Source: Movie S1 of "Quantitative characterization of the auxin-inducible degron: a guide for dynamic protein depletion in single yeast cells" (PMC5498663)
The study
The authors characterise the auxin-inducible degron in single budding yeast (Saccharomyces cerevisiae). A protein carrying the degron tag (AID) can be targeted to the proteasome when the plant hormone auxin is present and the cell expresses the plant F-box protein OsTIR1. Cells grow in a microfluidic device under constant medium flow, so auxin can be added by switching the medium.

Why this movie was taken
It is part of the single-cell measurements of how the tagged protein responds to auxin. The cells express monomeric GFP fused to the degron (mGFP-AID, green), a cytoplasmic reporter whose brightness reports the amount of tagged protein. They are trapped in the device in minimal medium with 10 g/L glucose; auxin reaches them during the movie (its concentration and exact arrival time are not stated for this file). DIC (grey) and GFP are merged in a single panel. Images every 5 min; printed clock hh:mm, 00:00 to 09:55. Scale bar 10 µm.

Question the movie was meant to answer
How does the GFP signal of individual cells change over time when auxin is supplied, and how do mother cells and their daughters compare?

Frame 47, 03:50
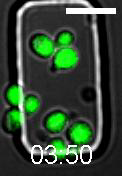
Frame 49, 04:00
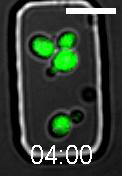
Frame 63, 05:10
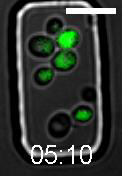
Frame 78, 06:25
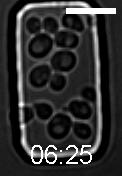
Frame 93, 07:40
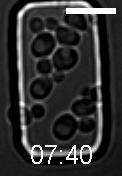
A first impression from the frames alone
Delayed reporter loss in the two daughters may end around their first budding (a G1 or Start gate). Frames: when loss begins (04:50-05:00), the upper left and central cells carry buds and fade first. The lower mother fades at the same time and shows a new nub by 05:10. The two laggards are unbudded, probably newly separated daughters. The upper right daughter starts her steep fall at 05:30-05:40, when two small buds appear above the upper pair, one touching her. The lower daughter falls at 05:50-06:10 and shows a nub by 06:25. Established: daughters usually have a longer G1 than mothers, and bud emergence follows Start. Inference: OsTIR1 supply, SCF or proteasome capacity, or reporter synthesis may change around Start, so the lag could reflect cell-cycle phase rather than being a daughter as such. That would also explain why attached buds fade with their mothers. Only two cells support this, and bud parentage is partly inferred.

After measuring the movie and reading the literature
Daughter cells' late degradation does not follow budding
In one movie, two newborn yeast daughters lost an auxin-degradable green protein about 35 to 65 minutes after their mothers, a delay the authors already reported, and in neither daughter could the loss be tied to the appearance of her first bud.

The test this idea needs most, timing of reporter loss against Start, cannot be run: Whi5 was not imaged, and there is no G1-arrest or OsTIR1 measurement. The test that can be run, timing against first budding, came out against it: 0 of 2 daughters give a usable match.

What is seen is the delay. Whole-cell green reaches half its 04:50 value between 04:56 and 05:05 in all five other bodies (three parents and two attached buds), but at 05:36 in the upper-right daughter and 06:00 in the lower one (same order). Touching cells in one frame behave differently, so display changes or uneven auxin cannot make the split. The green layer refreshes only every second frame, so each time is a 10-min sample.

This delay is the paper's own result: Movie S1's legend and Fig 1G, with 7 daughters and 21 mothers. The authors propose faster synthesis or immature degradation machinery in daughters.

The added claim is that the lag ends around the daughter's first bud. The lower daughter is empty at 06:10, before her nub at 06:20-06:25. In the upper-right daughter the nearby nub appears at about 05:25, before her steep fall. The order is opposite in the two, 30-40 min apart. That nub may not be hers: it stays at background green at 05:40-05:55, whereas two known buds held 16-20% of parental signal at about 15 min and 49-86% at about 20-30 min. A display floor could hide a thin bud, so parentage is unresolved. The single daughter shown in Fig 1G dims with no evident bud.

Some measurements favour or blur other readings. The lower mother was unbudded when she lost her reporter first, with a nub at 05:05, which a Start gate allows, since mothers pass Start fast (PMC2756959). Both daughters dip by about a quarter at 05:00-05:20; the lower one rebounds, then declines gradually. Cells also dip together at 04:40, so I cannot tell late onset from slow rate. The reporter swings within each division cycle in a mother (Fig 3B), so a phase effect on synthesis is conceivable.

The simplest account is inferred: free newborn daughters respond late, and attached buds (2 of 2) fade with the cell whose cytoplasm they share. Cause is untested. Lower auxin trapping is weak, because newborn daughters and young mothers had the same mean pH (PMC4175738). Seven searches found no Start-gated auxin degron, which is weak evidence of absence. The delay is right and already published; the budding gate is not supported, and nothing new is left.

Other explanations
1. Start or first-budding gate (the finding), about 0.1. For: daughters have a long pre-Start G1 and mothers a very short one (PMC2756959); M, unbudded at 05:00, loses first and her nub shows at 05:05, so she may have been past Start. Against: LD's half-loss (06:00) and full loss (06:10) come before her nub (06:20-06:25). For D1, if the nub is hers, it comes about 10 min before half-loss (05:36) and before the first steep sample; so the order is opposite in the two, 30-35 min apart (about 40 min by), against 10-min sampling. If the nub is not hers (favoured by) she has no dated bud. The one example daughter in Fig 1G dims with no evident bud (low resolution).
2. Faster reporter synthesis in daughters (an authors' proposal), about 0.2 as part of the cause. For: LD's signal rises during auxin, 0.71 to 1.06; the reporter is known to swing within each division cycle in a mother (Fig 3B). Against: display and focus swings of similar size exist; D1 does not rise.
3. Lower auxin trapping in a more acid daughter, about 0.05. For: buds 0.1-0.2 pH units more acid at the cortex (PMC4175738); medium pH matters here. Against: newborn daughters and 1-2-division mothers share a mean pH of about 7.1 there, and attached buds here do not lag.
4. Late local auxin. Against: M, touching LD, is empty by 05:10; A and C border D1. Under 0.03.
5. Heavier reporter load. Against: LD holds about half of M's green at 04:50 and is slowest. D1 is bright, so load could add to hers. Under 0.05.
6. Imaging artefact as the whole cause. Against: opposite behaviour in touching cells of one frame. Under 0.02. Display effects do limit rates and small dips.

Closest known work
Nearest: PMC5498663 (source, opened): same movie, same daughter delay. Left as new: only the proposed cell-cycle gate, which is not supported, so no new result remains.
PMC2756959 (opened, passages): daughters' long pre-Start G1, similar Start-to-bud interval in both; no degron.
PMC4175738 (opened, passages): mother-bud pH asymmetry; no auxin.
PMC12879018 (opened, keyword passages): yeast auxin degron parts; no daughter or cell-cycle passage returned.
PMC6587778 (not opened, search hit): fast depletion needs good TIR1 expression.
Seven searches gave no title or opening reporting a Start-gated auxin degron.

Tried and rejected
Parentage of the nub beside D1 by its green, with two known buds as positive controls and off-nub positions as background: at background. Parentage by position to 07:50: ambiguous. GFP repetition check: duplicated in pairs. Whole-cell integration as a check on circle placement: same order, but it showed the daughters' early dip and LD's gradual decline, so I withdrew the claim of a late start at normal rate. Fig 1G zoom for a daughter bud: none evident, too coarse for a small nub. Not runnable: Whi5 alignment, G1 arrest, OsTIR1 level.

